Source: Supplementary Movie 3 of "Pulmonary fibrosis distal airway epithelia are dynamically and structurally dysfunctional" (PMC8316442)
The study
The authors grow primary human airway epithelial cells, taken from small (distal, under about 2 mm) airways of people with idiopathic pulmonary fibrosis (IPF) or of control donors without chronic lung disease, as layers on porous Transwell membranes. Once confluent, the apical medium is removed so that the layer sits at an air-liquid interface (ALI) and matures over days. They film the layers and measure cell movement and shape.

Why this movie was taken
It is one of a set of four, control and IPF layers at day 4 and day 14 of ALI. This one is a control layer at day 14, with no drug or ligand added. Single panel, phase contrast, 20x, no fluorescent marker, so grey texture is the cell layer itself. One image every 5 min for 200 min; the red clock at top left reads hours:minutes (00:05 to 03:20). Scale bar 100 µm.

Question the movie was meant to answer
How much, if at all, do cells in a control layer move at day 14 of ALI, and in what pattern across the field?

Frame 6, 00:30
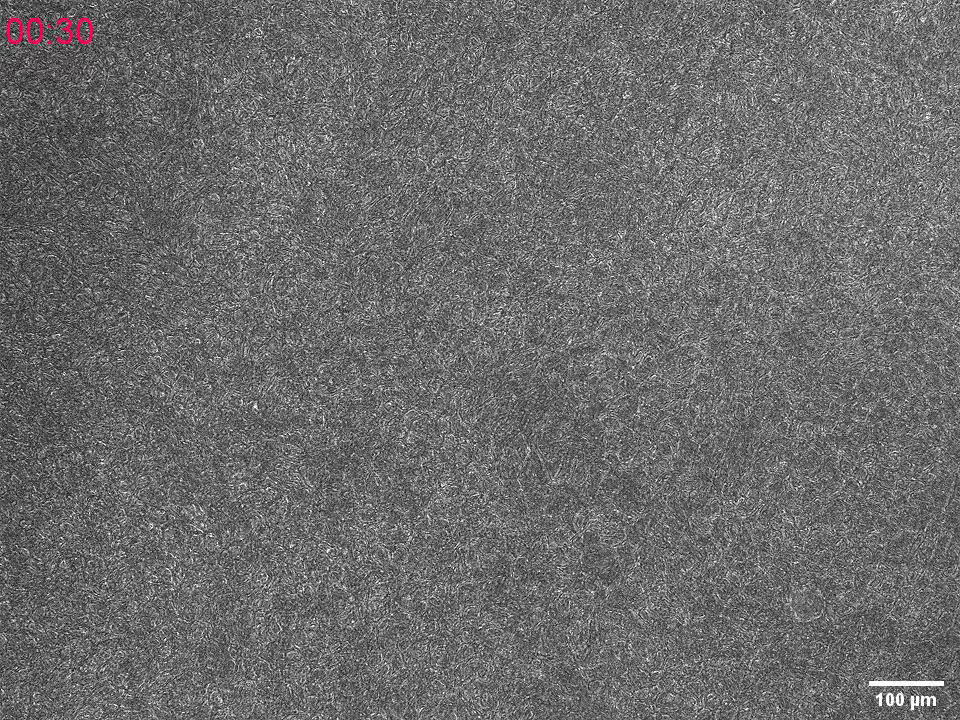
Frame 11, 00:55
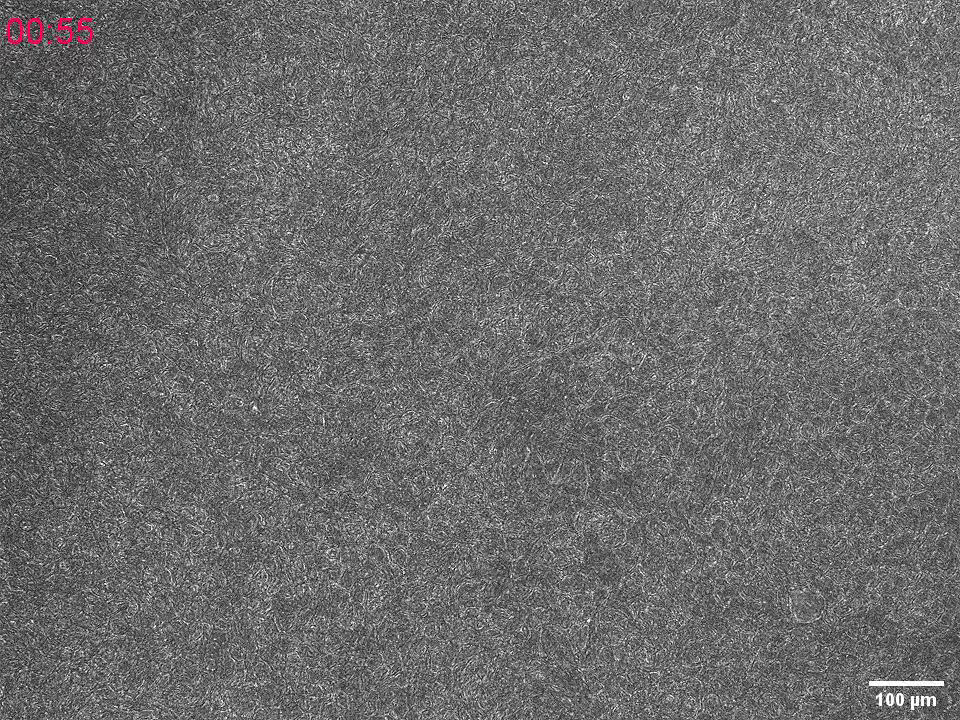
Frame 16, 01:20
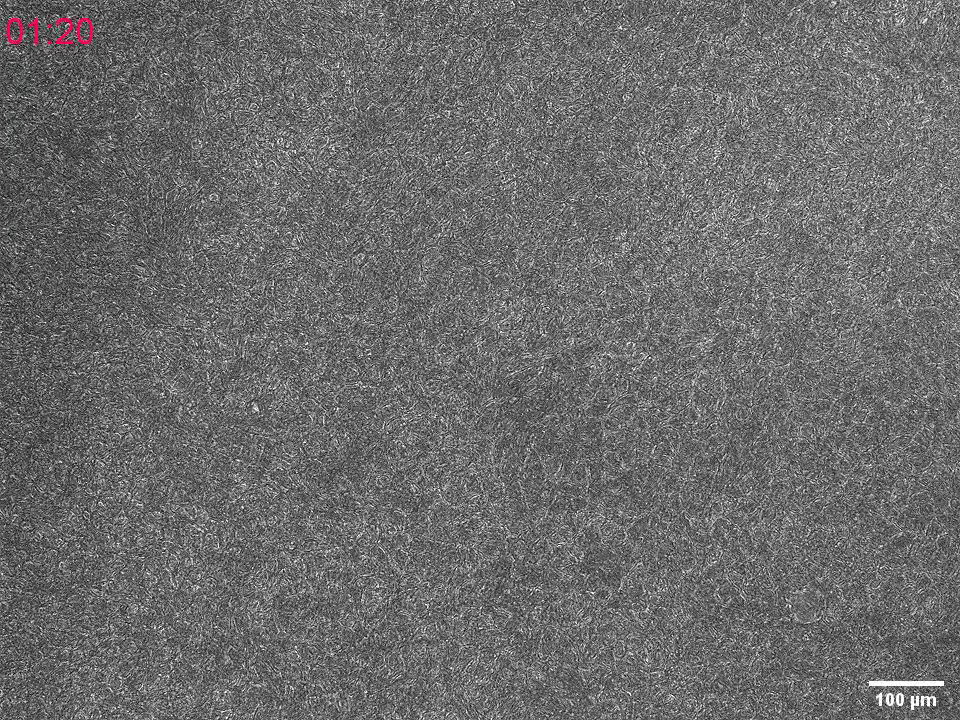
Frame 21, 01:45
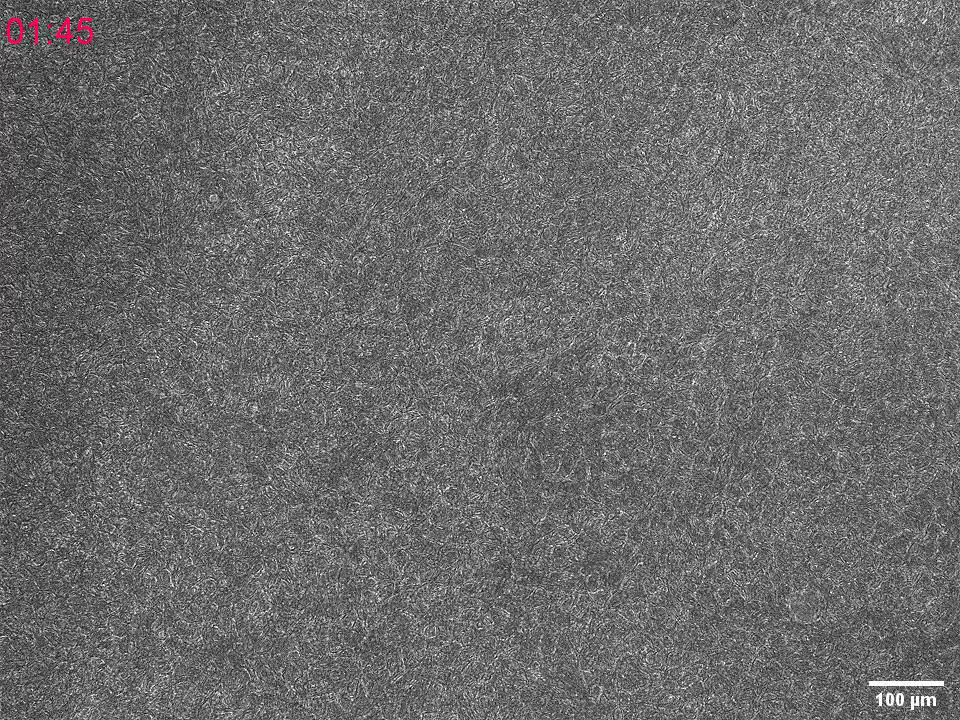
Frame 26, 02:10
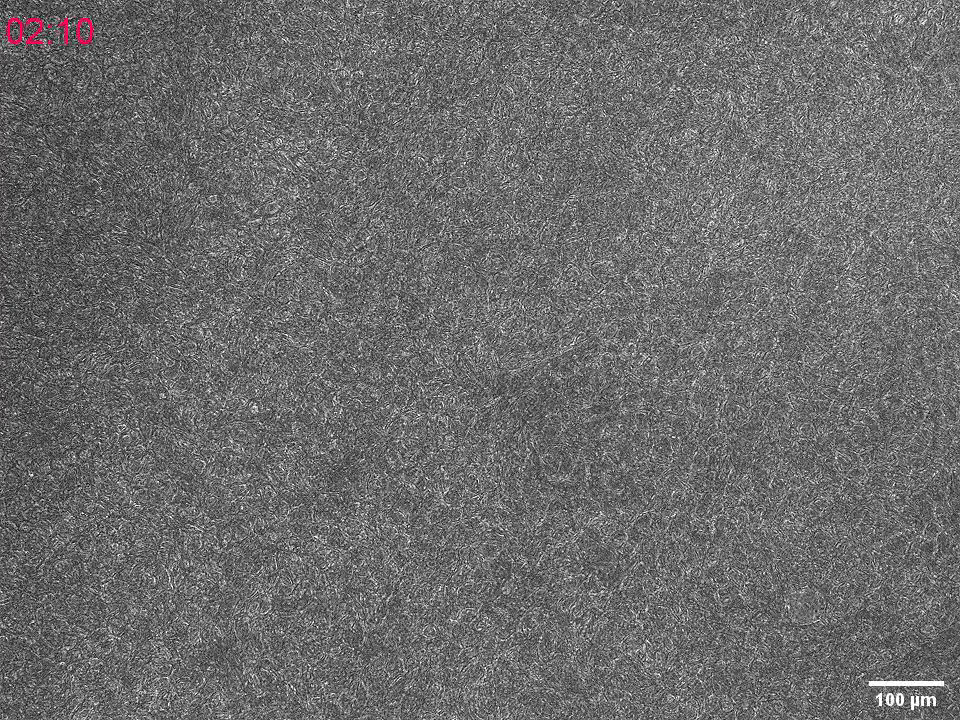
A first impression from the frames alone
Neighbouring groups creep apart for hours in a closed, jammed-looking control layer. The tracking in the notes has margin cells moving outward (up to about 3 µm per hour) while the band beside the bright spot moves the opposite way at about 1–2 µm per hour. No gap opens, so the strip between them must stretch, thin, exchange neighbours or be fed by cells rising from the basal layer. Jamming descriptions predict small caged fluctuations, not a persistent diverging pattern. Feeding of the strip by intercalation from below is a guess, but would be a mode of motion hidden from single-plane phase contrast. Slow membrane flexing or an optical distortion is the main dull alternative.

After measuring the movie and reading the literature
Jammed airway layer still creeps and locally stretches
In one film of a healthy airway cell layer that the authors call jammed, neighbouring patches about 100–200 µm across drift slowly apart for about two and a half hours and the strip between them widens by about 2% of its area per hour without tearing, a stretch small enough for the cells to absorb by changing shape.

What could not be tested comes first. There are no membrane beads, no labelled nuclei and no second plane, so membrane motion, neighbour exchange and entry of cells from below are untested, and so is the cause. The count is one strip in one field of one movie.

Within that limit, what the first reader saw is there. With the field median subtracted, the left margin moves outward at about 1.5–2 µm per hour and the band right of the bright spot moves the other way at about 1.2–1.4 on average, with a faster core. Rates barely change between 5 and 40 minute lags, so this is displacement rather than jitter. The band starts only near frame 10 and the margin has almost stopped by frame 34.

The strip between them dilates at 1.7±0.25% of area per hour, positive in 4 of 4 time blocks, while areas above and to the right contract slightly. Motion is correlated over about 100 µm, and the median net move is 3.5 µm in 195 minutes. Against persistence, maps from the first and last quarters do not correlate (0.03 and 0.14).

Membrane flexing is less likely than cell-layer creep but not excluded. The bright spot stays nearly still, yet it lies near the still zone between the groups, so that alone proves little; the stronger argument is the steep change of speed over 80 µm. Fast focus change is unrelated to the motion; slow focus drift is not excluded.

The proposed biology goes too far. About 5–7% area gain can be absorbed by cell shape or height (inference). Texture in the strip turns over about as elsewhere, with a very small trend in the direction intercalation would give; texture is lost faster where motion is faster, which shear or some rearrangement could cause. Nor is the jammed label contradicted: most moves are below a cell diameter, and a published model gives correlated swirls even in the solid phase.

Repeats are weak: 1 of 4 movies, in 1 of 7 windows of the other untreated control, and 0 of 7 in a drug-jammed layer. Slowing in that control hints at settling after handling, but the paper's pooled control curve is flat.

The paper plots control speed of this size, while its colour scale hides the pattern. Figs 3 and 4 and the supplementary figure images were not opened. Other bronchial work calls jammed layers essentially stationary with small local motions. Verdict: a sound but single observation, a new case of known slow collective creep, of modest interest.

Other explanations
1) Membrane flexing: bead test cannot be run. The bright spot follows stage jitter (slopes 0.89, 0.81) and drifts about 0.3 µm/h per axis, but it lies near the still zone between the two groups (windows left of and above it also move under 1 µm/h), so its stillness alone does not rule flexing out. Against it: vx rises from 0.6 to 4.7 µm/h between window centres 80 µm apart, about 5% per hour, and the field has swirls (curl SD 1.4 versus divergence SD 1.0 %/h); a plastic membrane is unlikely to do this (inference). About 0.10.
2) Optical or focus distortion. Against: relative step uncorrelated with frame-to-frame sharpness change (0.00) or stage shift (0.05, −0.03); patchy, not smooth radial. This tests fast focus change only; slow focus drift is not excluded, though mean grey changed by under 1%. The strip lies partly in the shaded zone, where texture tracking is poorer (upper-left peak 0.52 versus 0.59 overall). About 0.08.
3) Basal cells rising into the strip. Cannot be seen or excluded in one plane. Not needed for about 6% area. Registered texture peak in the strip 0.576 versus 0.589±0.073 overall; rank correlation with divergence −0.09 (p = 0.03), a very small effect in the direction intercalation would give. About 0.05 as main cause.
4) Neighbour exchange or incomplete jamming in the fast band. For: up to 5.8 µm/h in one window, MSD exponent 1.6–1.7, faster texture loss where faster. Against: median net move 3.5 µm. Exchanges uncountable. About 0.12.

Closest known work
Nearest: PMC7075903 (opened by passage): dense active matter model; persistent motility plus elastic modes, longitudinal and transverse, gives correlated swirl-like motion over ten or more cell sizes, also in the solid phase. Same: slow correlated patches in a nearly solid sheet. Differs: theory and monolayers, not airway ALI. Left as new: one measured dilating strip, about 2 %/h, in one control airway ALI layer.
PMC8316442 (opened): source; residual control speed plotted, spatial pattern not found.
PMC7542457 (opened): jammed bronchial layers 'essentially stationary', 'occasional small local motions' insufficient to uncage. Same system type; no persistent field described in the passages read.
PMC13213797 (opened): bronchial ALI; 'migratory' set at 1.8 µm/h or more, so this layer (rms about 1.4) would fall below; no divergence map in passages read.
PMC7026004 (opened): irradiation unjamming; jammed cells rarely rearrange.
PMC10151827, PMC8570695 (abstracts only).

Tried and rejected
Global drift and jitter (median subtracted); tracking noise (lag scaling, synthetic test); fast focus coupling (none). Search for a fixed substrate pattern was uninformative: peaks too broad; in the band the region-wide peak stayed at zero shift for lags of 6 to 20 frames because motions in that region differ and the band's up/right core is small, which does not help the drift reading. Faster texture turnover in the strip: not found beyond a very small effect. The lag-12 band value failed (NaN) and was not used.

